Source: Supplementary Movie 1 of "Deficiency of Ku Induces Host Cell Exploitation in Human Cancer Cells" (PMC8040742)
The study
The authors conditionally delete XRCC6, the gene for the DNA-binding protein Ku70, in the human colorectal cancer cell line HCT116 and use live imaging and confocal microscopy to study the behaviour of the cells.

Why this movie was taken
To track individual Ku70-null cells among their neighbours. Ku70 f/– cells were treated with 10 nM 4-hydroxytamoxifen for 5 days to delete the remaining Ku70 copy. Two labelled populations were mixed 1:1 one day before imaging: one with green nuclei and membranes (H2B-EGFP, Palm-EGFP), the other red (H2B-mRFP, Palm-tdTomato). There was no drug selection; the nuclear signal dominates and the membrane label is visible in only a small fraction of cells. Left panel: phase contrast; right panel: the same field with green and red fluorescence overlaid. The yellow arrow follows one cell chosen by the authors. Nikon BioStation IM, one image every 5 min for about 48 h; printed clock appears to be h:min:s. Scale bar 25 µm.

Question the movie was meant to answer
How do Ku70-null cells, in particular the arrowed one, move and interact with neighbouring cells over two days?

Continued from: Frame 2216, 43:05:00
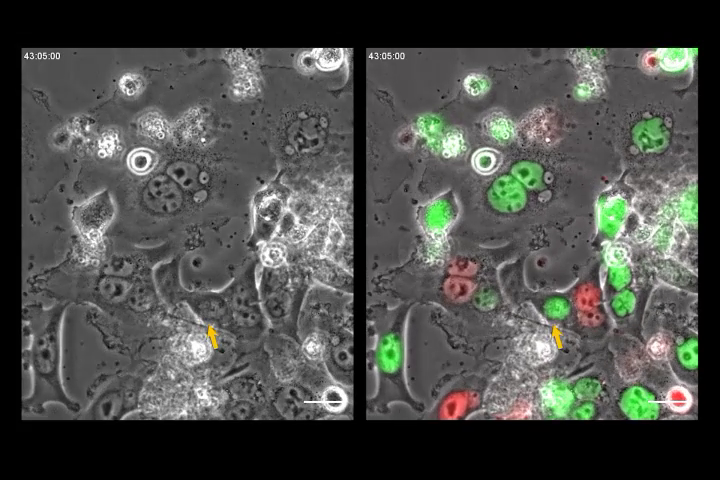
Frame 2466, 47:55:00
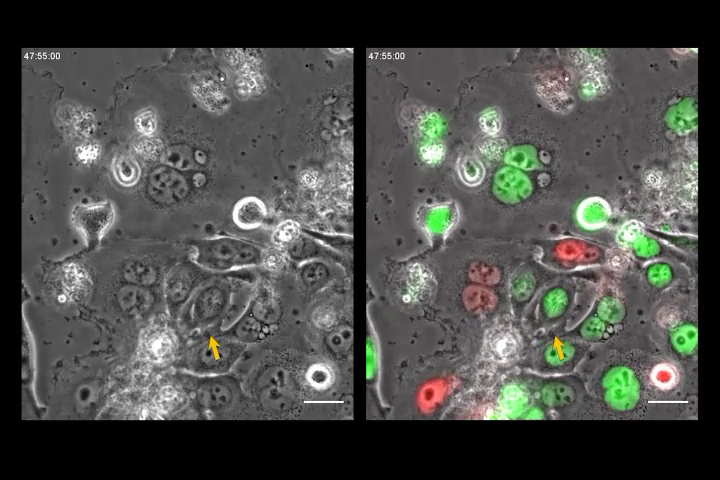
The arrowed cell and its H2B-mRFP host part as two living cells, ending the cell-in-cell episode by escape rather than digestion or fusion. They remain one sheet until about 44:40. From 45:25 the nuclei press together and by about 45:50 the EGFP nucleus is clearly indented, probably squeezed as the sheet contracts. By 46:15 the host has pulled away as a spindle with its own outline, and by 47:55 the arrowed cell is a separate lens-shaped cell, spread flat with an intact, oval nucleus. Nearly a day of unmixed labels and then clean separation argue strongly against the shared cytoplasm I had left open. Full internalisation was never proven, so prolonged tight overlap remains possible.

The two EGFP nuclei from the earlier division move about 20 µm apart, so that division probably yielded two cells after all, with a long delay before the sisters parted; the border itself is not resolved. The spiky EGFP cell above them rounds into a refractile sphere, while EGFP cells, one apparently binucleate and vacuolated, spread out of the lower heap. Adhesion still varies cell by cell.

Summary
Ku70 helps repair broken DNA and protect telomeres. These HCT116 cells, five days into its deletion, show enlarged or multiple nuclei and asynchronous death, yet many still adhere, contract and crawl. An EGFP-labelled giant crawled and retracted, and two small EGFP cells parted from it, the arrowed one by 02:10 and another by 03:35. The giant then rounded (03:55), broke down (04:20) and lost its swollen EGFP-bright remnant by 11:50. Most neighbours rounded during the first 19 h, and several blebbed or disintegrated. From about 19:30, just after an abrupt change in the culture at 19:20, survivors spread again, including binucleate cells. Meanwhile the arrowed cell squeezed along and across neighbours, apparently entered an EGFP cell (16:05 to 18:10), and was out beside the blebbing host by 18:15. It then lodged in or tightly against an H2B-mRFP cell from about 22:40, flattened with it after 38:15, and was separate by 46:15 to 47:55. The giant's other cell apparently entered an EGFP neighbour (22:35 to 24:10) and probably came out from 31:45. That neighbour appeared to divide at 36:20. Actomyosin contraction and adhesion turnover probably drove the invasions; neither was labelled.

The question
Partly answered. The arrowed cell moves repeatedly onto, against and apparently into other cells, then leaves alive. The two-colour contact is the best evidence: at 31:20 one outline encloses its compact EGFP nucleus and a bent H2B-mRFP nucleus, and at 47:55 it is a separate, spread cell. Labels that stay unmixed for nearly a day argue strongly against fusion. The same-label contacts with the giant (00:00 to 02:10), the EGFP neighbour (16:05 to 18:15) and the second small cell's host (22:35 to 32:40) are weaker, because budding, overlap, division or fusion could look alike. Without z-sections or a resolved vacuole, full internalisation is unproven; without Ku70-positive controls, dependence on Ku70 is untested.

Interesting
First, two small nucleated cells left the giant before it died, and both later seemed to enter and leave other cells. They could be escaping inner cells or buds from a polyploid cell. Separation is certain, origin is not. Confocal stacks with membrane labels, differently labelled mixtures and DNA-content measurements would distinguish them.

Second, rounding and re-spreading were broadly shared across the field, and re-spreading began 10 to 20 min after fine debris vanished and the mRFP-channel background fell at 19:20. A medium exchange is the likeliest cause, though refocusing may add to the visual change; I am moderately confident. Entosis is known to be favoured by low adhesion (PMC4091095), so the rounded phase may have promoted the first apparent invasion. Control cells filmed in the same chamber, with handling, temperature and pH logged, would test it.

Third, the host's nucleus bent around the arrowed cell's nucleus (30:00 to 31:20), relaxed by 36:30, bent again (38:40 to 39:35) and relaxed as the pair spread, and both cells survived. This suggests largely reversible compression; I am confident of the deformation, less so of its cause. Myosin or ROCK inhibition, with lamin and DNA-damage reporters, would show whether contractility drives it and whether it adds damage where Ku70 is missing.

Fourth, a rounded EGFP cell split its nuclear signal and furrowed in about 20 min (36:10 to 36:30), its furrow faded, and the two nuclei parted only hours later. Delayed or faltering cytokinesis fits and could feed the binucleate and giant cells seen here; chromosome and membrane imaging of such divisions would test it.

